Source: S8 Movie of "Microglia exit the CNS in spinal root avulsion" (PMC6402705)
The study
The authors use a laser to injure spinal sensory roots in living, anaesthetised zebrafish larvae, as a model of obstetrical brachial plexus injury, and follow the phagocytic cells (microglia and macrophages) over time by spinning disk confocal imaging.

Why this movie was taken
It is one of a set examining encounters between phagocytic cells; this one pairs a microglia with a macrophage. It is an excerpt from a 24-hour time-lapse starting at 4 days post fertilization in Tg(pu1:gfp);Tg(sox10:mrfp) fish. Green (pu1) labels both microglia and macrophages, so colour does not separate them; the authors told them apart by starting location. Red (sox10) labels glial and neuronal cells of sensory and spinal nerves. Top: green and red merged. Bottom: greyscale, apparently the green channel alone. Blue triangle: microglia. White triangle: macrophage. Yellow box: the region chosen for the encounter. The printed clock runs 00:00 to 02:15, apparently hours:minutes, about 5 min per distinct frame. No scale is given, and the injury site is not marked.

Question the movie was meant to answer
How does each of the two marked cells behave over time, including in relation to the other?

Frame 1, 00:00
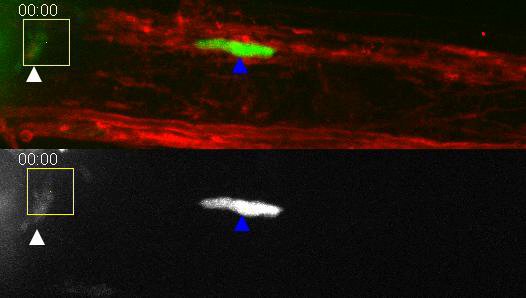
Two kinds of phagocyte respond around the injured sensory root. Microglia live within the central nervous system, where they survey tissue and engulf dying cells, while macrophages patrol the periphery. Transition zones such as the root entry zone, where sensory axons enter the spinal cord, normally separate central from peripheral cells, but after root avulsion in zebrafish larvae microglia can cross there and take up peripheral debris (PMC10562931). Injury could draw both types, so the movie asks how one microglia and one macrophage move and whether each alters the other's behaviour. Both express pu1, a myeloid transcription factor, so identity rests on the authors' tracking of where each cell began.

At the start, the cells are apart, with roughly two microglial lengths of tissue between them. The microglia is stretched along a sox10-labelled tract, without visible branches and with a thick body tapering to a thinner, dimmer end. This shape suggests an activated or migrating cell using the fibres as a track, although one frame cannot show movement or direction. The macrophage, inside the box, is a faint, ill-defined streak in hazy signal, with a sox10-positive spot overlapping its lower end. It may lie out of the focal plane or express less reporter, so its shape says little about its activation. The sox10-labelled bundles look largely continuous here, with no obvious lesion.

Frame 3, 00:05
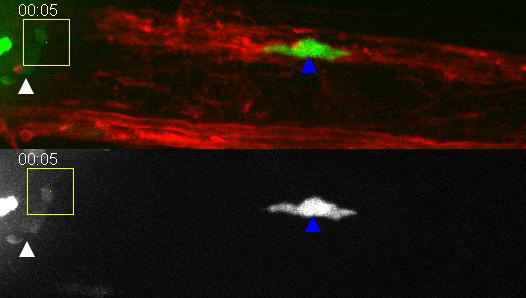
The microglia is migrating fast along the sox10-labelled tract, away from the macrophage. It has advanced most of its own length in five minutes while the surrounding fibres stayed in place, so this is crawling rather than tissue drift. That supports the earlier reading of a migrating cell: the thick end was leading and the thin, dim end trailing. The body now bulges between tapered processes fore and aft, probably because actin-driven protrusion extends the front while actomyosin contraction brings the bulky cell body forward and pulls in the rear.

The marked macrophage remains faint, now a patch inside the box with a lobe below it. A compact sox10-positive spot lies at its outer side, further out than the spot at 00:00, so it may be cargo carried by a cell that is shifting outward. A much brighter pu1-positive cell has appeared at the edge of the field beside it; it may have crawled in or come into focus, and its identity is unclear. No contact with the microglia is visible, so nothing yet shows that the macrophage caused its departure. A distant cue or ordinary patrolling could equally explain it.

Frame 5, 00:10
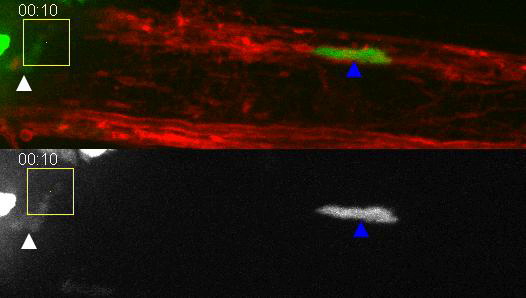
The microglia keeps crawling along the same sox10-labelled tract, away from the macrophage, advancing about half its length while the fibres stay in place. That is somewhat less than in the previous five minutes. Its rear moved further than its front, so the cell shortened slightly, and the central bulge flattened into a more even rod with a broader leading half. This fits the contraction phase of the crawling cycle suggested earlier: the rear is pulled in and the bulky contents, probably including the nucleus, shift forward. The cell also looks dimmer, as expected if its cytoplasm has spread out, although a small change in depth would do the same.

The marked macrophage is still a faint smear near the box, with no resolvable displacement. The brighter pu1-positive neighbour remains at the edge, and another now shows at the upper border, so several phagocytes occupy this area. The marked pair is moving further apart without contact, leaving the microglia's cue unknown.

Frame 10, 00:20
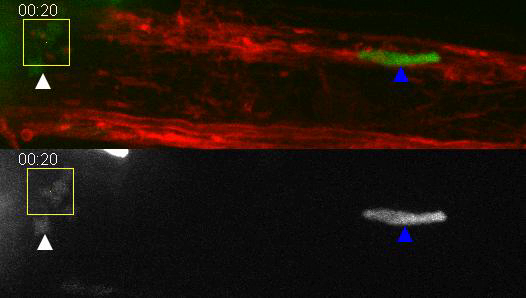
The microglia crawls in a stop-and-go rhythm along the same tract, away from the macrophage. At first its front stalled while its rear drew in, so the cell shortened and its leading end broadened and tilted off-axis. By 00:20 it had re-extended to its earlier length and surged about half a body length, narrow front aligned with the sox10-labelled fibres. The broad tip was probably an actin-rich protrusion probing for a path, after which the rest of the cell followed. The repeated elongation and contraction support the crawling cycle proposed earlier.

The macrophage now appears as faint, patchy pu1 signal in and just below the box, shifted inward from its earlier streak, so it is probably moving or remodelling there. Small sox10-positive specks among the patches could be engulfed debris, but overlap in depth would look the same. Its bright neighbour has left the edge of the view or the focal plane. The marked pair still makes no contact.

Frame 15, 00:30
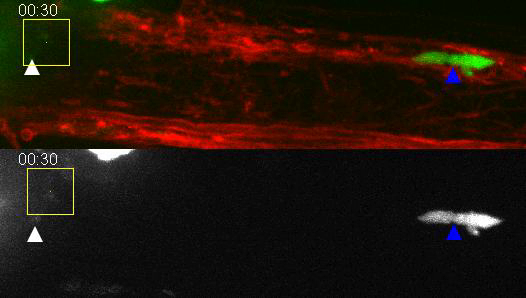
The microglia crawls like an inchworm, its front and rear moving at different times. First the front shot ahead by about three-quarters of a cell length while the rear followed only half as far, stretching the cell by over a third. Then the front held, the rear kept coming in and the cell returned to its original length. Actin-driven extension followed by actomyosin contraction remains the likely engine. As it shortened, the front half thickened and brightened, probably as cytoplasm piled up there, although a change in depth could contribute. A short side process now projects from this half, off the fibre axis. With the front stalled, the cell may be probing for a new path or material to engulf.

The macrophage has almost vanished from the box, with its marker shifted toward the field edge, so it is probably moving out of view or focus. The sox10-positive specks faded with it, which modestly favours carried debris over overlap, since nearby fibres stayed sharp. The pair continues to separate without contact.

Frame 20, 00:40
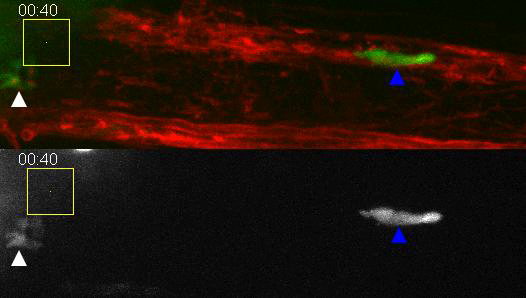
The microglia has reversed and is crawling back along the same sox10-labelled tract, toward the macrophage. It did not turn around: its former rear became the front, as expected when a bipolar cell switches actin protrusion to its other end. By 00:35 the new front had advanced about half a cell length, stretching the cell slightly as the side process was withdrawn. Then it slowed while the new rear caught up, restoring the original length. The bulky body shifted forward, leaving a compact, bright rear knob that is probably contracting. The reversal makes steady flight from the macrophage unlikely and suggests patrolling, which about 30% of microglia in uninjured zebrafish spinal cord do, moving up and down the cord (PMC4553390). The cells remain about four microglial lengths apart, so contact with this macrophage did not trigger it, but the microglia turned close to the far edge of the field, where an encounter with an unseen cell cannot be excluded.

The macrophage has reappeared, first as faint pu1 signal across the box and then as patchy, branched signal below it, so its fading at 00:30 was not a lasting departure. Sox10-positive signal returned with it and moved alongside, strengthening the case for carried debris, although overlap is still possible.

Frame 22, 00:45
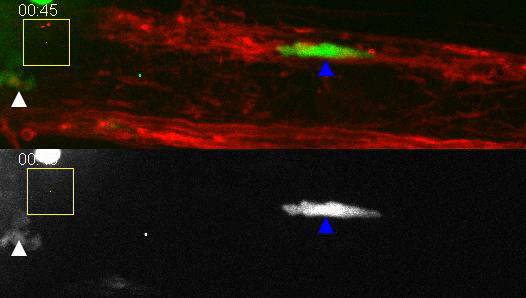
The microglia has committed to its reversal and is crawling fast along the sox10-labelled tract toward the macrophage. Its front advanced nearly a full cell length in five minutes and its rear about three-quarters, so the cell lengthened by roughly a fifth while the fibres stayed in place. The compact rear knob has gone: the pu1 signal is now brightest in a central bulge, behind a ragged front and ahead of a thin tail. This fits the contraction proposed at 00:40, with the rear's contents probably squeezed forward as the front extended, although a change in depth could add to the brightness.

The macrophage barely moved. It remains a faint cluster of lobes below the box, with weak sox10 signal still overlapping it, so the shrinking gap, now about three microglial lengths, is almost entirely the microglia's doing. Attraction toward the macrophage, a cue shared by both cells, or a patrol turn would all look like this. A bright, rounded pu1-positive cell has also come further into view above the box, so the macrophage is not the only possible source of a cue.

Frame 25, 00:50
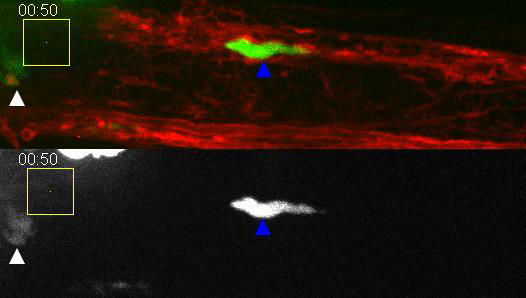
The microglia keeps crawling toward the macrophage along the sox10-labelled tract, but more slowly. Its front advanced about half a cell length and its rear slightly more, so the cell shortened a little. The pu1 signal, which peaked mid-cell at 00:45, now fills the front half, leaving a dimmer tail that ends in a fine strand, probably a retraction fibre still stuck to its track. Contraction from behind is probably pushing cytoplasm, and perhaps the nucleus, into the front. The body has also bent, perhaps to fit around fibres or a neighbouring cell.

The macrophage has drawn in its inner lobes and become a more compact, still faint patch near the field edge, with a sox10-positive speck at its lower end. It is not visibly extending toward the microglia, although part of it may be out of focus. The bright pu1-positive neighbour now spreads along the upper border, further inward. The marked pair is a little over two microglial lengths apart, without contact, so attraction remains unproven.

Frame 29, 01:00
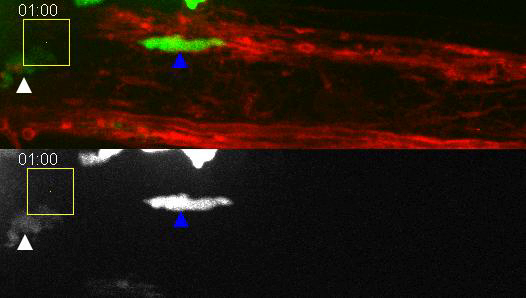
The microglia pauses to choose a path, then sprints toward the macrophage along the same tract. At first its front barely advanced and split into two prongs, while the rear drew in and its fine strand vanished, shortening the cell by about a fifth. By 01:00 one prong had won: the front is single again, aligned with the sox10-labelled fibres and nearly a cell length further on, with the rear close behind. In dendritic cells, several protrusions explore different paths and all but one are then retracted by contraction (PMC7265309); something similar probably happened here, perhaps around an obstacle.

The macrophage has spread faint lobes inward, into the lower edge of the box, with weak sox10 signal still at its outer side. Both cells now contribute to closing the gap, to about one microglial length, though the microglia does most of it. Mutual attraction is possible, but a bright pu1-positive neighbour has pushed a lobe to within about a third of a cell length of the microglia, so a shared or different cue remains plausible. No contact is visible.

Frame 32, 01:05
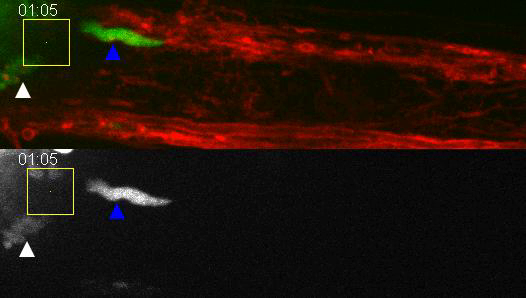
The microglia is still crawling toward the macrophage, and its front has now reached the end of the visible sox10-labelled tract. Front and rear each advanced about two-thirds of a cell length, so its length hardly changed and protrusion and rear retraction were nearly balanced. The body has become sinuous, with a blunt, dim, frayed front angled off its former line. It is probably threading around unlabelled tissue or probing beyond the fibres, though a front tilting out of focus would also look dim.

The macrophage has drawn its inner lobes back slightly into a faint oblique band pointing toward the box, with a sox10-positive speck at its outer end. The microglia therefore did all the closing, leaving a gap of about two-thirds of its length.

The bright neighbour has largely left the upper border, and faint pu1-positive lobes, perhaps its own, now touch the top of the box. The microglia passed its nearest lobe without stopping, so that lobe was probably not its target. A cue shared near the box remains possible.

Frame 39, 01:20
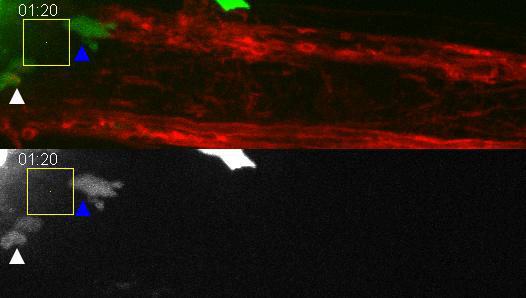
The microglia enters the boxed region, then stops and backs out. Until about 01:15 its front advanced ever more slowly while its rear kept coming in fast, so the cell shortened by nearly a third and the front lay inside the box. By 01:20 the front had pulled back to the box's edge and the former rear had broadened into short prongs and a side lobe. Protrusion has probably switched ends again, as at 00:35, with several new fronts competing.

The macrophage first drew back, then separated into two faint lobes, the inner one reaching toward the lower edge of the box. Even at closest approach, a gap of over half the microglia's shortened length remained. The box is probably where the authors placed the encounter: in a companion movie of two microglia, such a box marks a contact, made there by thin, dim processes that can just be resolved. The retreat fits repulsion after such a contact, but none is resolved here. The microglia has dimmed and may lie deeper in hazy signal, so thin processes could have touched unseen. A very bright pu1-positive cell at the field edge came about as close, so it could also be involved, and ordinary patrolling remains possible.

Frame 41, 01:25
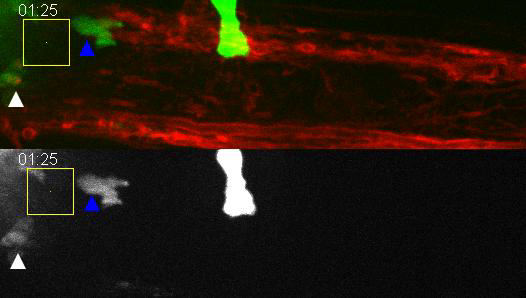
The microglia continues its retreat, but slowly, because its new front is probably still split between rivals. Both ends shifted away from the box by only about a tenth of a cell length. The several short prongs of 01:20 have consolidated into two, one thin and one broader and angled off the fibre axis. This supports the proposed competition between new fronts: actin growth has probably narrowed to two sites, and the cell cannot move far until one wins.

The macrophage has drawn in or lost focus on its inner lobe, leaving a blurred patch with sox10-positive signal at its outer side. It does not follow the microglia, so the gap widens from both sides, still without visible contact. A different pu1-positive lobe now reaches into the upper corner of the box and is nearer to the microglia's trailing end than the macrophage is, so it is another candidate for whatever turned the microglia back.

Another, much brighter pu1-positive cell pushes in from the upper border, extending almost one usual microglial length across the sox10-labelled tract with a club-shaped front. It lies only about one usual microglial length ahead of the microglia, so a cue from it could also be drawing the microglia back.

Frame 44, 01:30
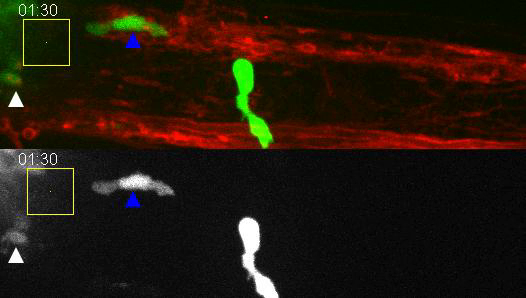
The microglia has resolved its split front and is crawling quickly away from the macrophage, back along the sox10-labelled tract. Its front advanced nearly a full cell length and its rear only about a third as far, so the cell stretched by over half. A single tapered front has replaced the two prongs, supporting the idea that competing protrusions were holding the cell back. The brightest pu1 signal, probably the thick body containing the nucleus, is now mid-cell, with a dim rear lobe still to be pulled in.

The macrophage remains a faint patch with overlapping sox10 signal and does not pursue, so the microglia alone is widening the gap.

The bright neighbour has left the upper tract and reached the lower one, its rounded rear now where its front had been. Its narrow waist between two bulges suggests it is squeezing through tissue. It did not turn toward the microglia, which stayed on its own tract, so nothing shows that the two are interacting.

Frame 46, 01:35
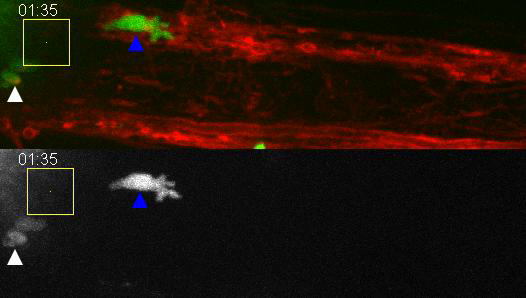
The microglia stalls as its front splits again, so the single front at 01:30 was only a brief win. Its front gained less than a tenth of a cell length while its rear came in by about a fifth, shortening the cell slightly. The dim rear lobe has been drawn into a thin tail, probably by actomyosin contraction. In front, the single taper has given way to about four short prongs, spread where the sox10-labelled fibres form a denser mesh. Actin growth is probably sampling several paths between the fibres, and the slowing again fits the idea that divided protrusion holds the cell back.

The macrophage has spread a faint inner lobe back toward the lower edge of the box, while its sox10-overlapping outer lobe stays put. This offsets the microglia's rear retraction, so the gap stays near one microglial length. One lobe is not pursuit.

The bright neighbour has crossed the lower tract and almost left view, moving about one microglial length. The microglia did not follow, so attraction to that cell looks less likely.

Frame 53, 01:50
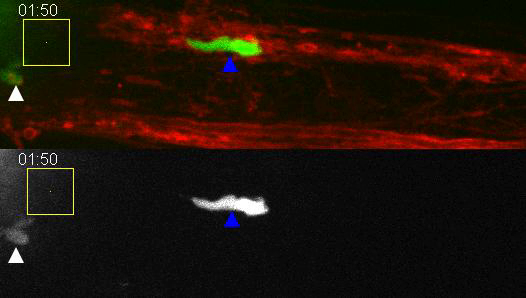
The microglia again narrows several protrusions to one, then speeds away from the macrophage along the sox10-labelled tract. At first its front held still while the prongs thinned out and the rear drew in slightly. A single slender leader then led it through the fibre mesh, advancing the front about half a cell length, followed by another two-thirds or so with the rear keeping pace. This repeats the link between divided fronts and stalling.

The brightest pu1 signal moved from mid-cell, just behind the leader, into a blunt front, leaving a thin tail and a faint strand. Rear contraction is probably driving the nucleus and cytoplasm forward. The whole cell also brightened, which supports the suggestion that it lay deeper near the box.

The macrophage drew in or lost focus on its inner lobe, keeping its sox10-overlapping patch in place. It does not pursue, so the gap doubles to about two microglial lengths. The bright neighbour is gone, yet the microglia continues, further weakening attraction to that cell.

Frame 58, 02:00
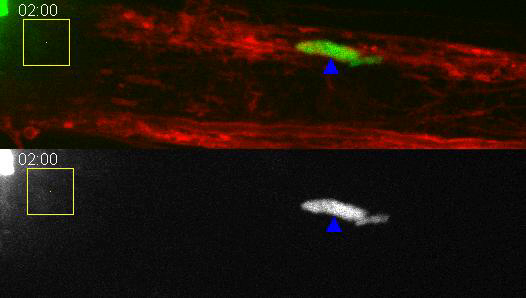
The microglia accelerates away from the macrophage along the sox10-labelled tract, now with well-coordinated ends. It first pushed out a thin leader with a small forked tip, advancing its front about two-thirds of a cell length and its rear about half. Front and rear then each moved roughly another four-fifths. The fork did not stall it this time, so small splits at the tip of one leader seem less disruptive than several competing fronts.

The thick, bright body passed from the front to mid-cell as the leader grew, then became a smoother rod behind a dim, thin tip angled off the fibres. The thin tail disappeared into a blunt rear, probably through actomyosin contraction.

The macrophage shrank to a faint patch, then vanished with its overlapping sox10 signal, so it probably left the view or focus. A very bright pu1-positive cell has appeared at the field edge beside the box, but its identity is unclear. With more than three microglial lengths now separating the microglia from that edge, any short-range repulsion is unlikely to be sustaining its run.

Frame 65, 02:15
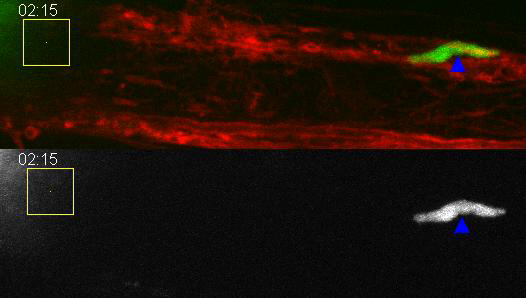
The microglia keeps running away from the macrophage along the sox10-labelled tract, but it has slowed from its sprint to roughly a third to half a cell length per five minutes. Its ends stay coordinated, so its length hardly changes. The slowest step came as the front broadened into two corners ahead of a narrow waist. By 02:15 the waist was gone, and the cell had become a smooth arch with a single tapered front overlapping the fibres. It probably squeezed its thick body, perhaps including the nucleus, through a tight gap. A fork again slowed the cell without stopping it.

The macrophage has not reappeared, and the bright cell at the edge has left the view or focus. The microglia is now over four of its lengths from that edge and still moving, back in the stretch of tract where it reversed after 00:30. Turning back near the macrophage fits repulsion, but that distant reversal shows that it can also turn with no other phagocyte visible beside it. That first turn lay close to the limit of the view, though, so an unseen partner there is possible. No contact was resolved, so one approach cannot settle the cause.

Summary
Around an injured sensory root, microglia and macrophages migrate through neighbouring territories. Here the microglia shuttled along one sox10-labelled tract. It crawled away from the macrophage from 00:00 to 00:30, and by 00:35 had reversed without turning round, its former rear leading. It then ran back, reaching the boxed region by about 01:15. By 01:20 it was backing out, and its ends swapped roles again. Competing protrusions slowed it at 01:20–01:25 and 01:35–01:40 before single fronts led it away, and by 02:15 it was over four of its lengths from the field edge beside the box, where it had turned after 00:30. Its alternating extension and shortening fit actin-driven protrusion with actomyosin contraction, although neither was labelled.

The macrophage stayed near the box as faint lobes, overlapping sox10 signal from the start. It faded at 00:30, was back at 00:35 and was lost by 02:00. Brighter pu1-positive cells came and went, one of them crossing between tracts around 01:25–01:35. The main fibre bundles moved by less than a tenth of a cell length, so the microglia's travel was crawling rather than tissue drift.

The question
The movie answers this partly. It shows clearly how the microglia behaves: outward run (00:00–00:30), return (00:35–01:15), retreat (01:20) and second outward run (01:30–02:15). The macrophage remodels locally, neither pursuing nor visibly fleeing, but it is too faint to follow well.

Their relationship stays unresolved. The microglia turned back near the macrophage, inside the box, which in companion movies marks a contact, so the authors probably place the encounter at about 01:15. This fits repulsion after brief contact through dim processes. However, the frames resolve a gap of over half the microglia's shortened length at closest approach, whereas dim touching processes can be resolved in the companion movie of two microglia. Other pu1-positive cells came as close. The microglia also reversed about four lengths away, near the edge of view, by 00:35. In another companion movie a microglia reversed repeatedly over 18 hours along a similar tract, sometimes with no bright phagocyte nearby, and about 30% of microglia in uninjured zebrafish spinal cord patrol up and down it (PMC4553390). One approach therefore shows a turn associated with proximity, not its cause.

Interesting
1. The microglia reversed twice by swapping front and rear (by 00:35 and by 01:20). Polarity may switch between two ready poles while the tract sets the axis. The swaps are clear; the mechanism is a guess. In neutrophil-like cells confined to channels, stimulating the rear can reverse slow, weakly polarized cells, while myosin II makes strongly polarized rears resist (PMC8595366). Imaging an F-actin reporter in microglia, then locally photoactivating Rac at the rear, would test it.

2. The microglia slowed when its front divided into several prongs (00:55, 01:20–01:25, 01:35–01:40) and sped up once one led (01:00, 01:30, 01:50). Protrusions may compete for actin machinery, as modelled for amoeboid cells (PMC12088397), or tissue obstacles may cause both splitting and slowing. I am moderately confident of the link, but a small fork at 01:55 did not stall it. Measuring speed against prong number in many cells, with Arp2/3 or myosin inhibition, would help.

3. Sox10 signal overlapped the macrophage from the start, shifted with it, faded and returned with it (00:30–00:35) and vanished with it by 02:00, while far brighter pu1-positive cells had none, so it is not spill-over from the pu1 reporter. It probably is carried debris from sox10-lineage cells, with moderate confidence because overlap in depth or pigment fluorescence is possible. In a companion movie the authors report such debris only in the microglia, and macrophages there are very bright in pu1. The faint, sox10-positive marked cell therefore looks unusual for a macrophage, so its identity rests on their tracking. Three-dimensional imaging with a phagosome marker and a microglia-specific marker would test this.

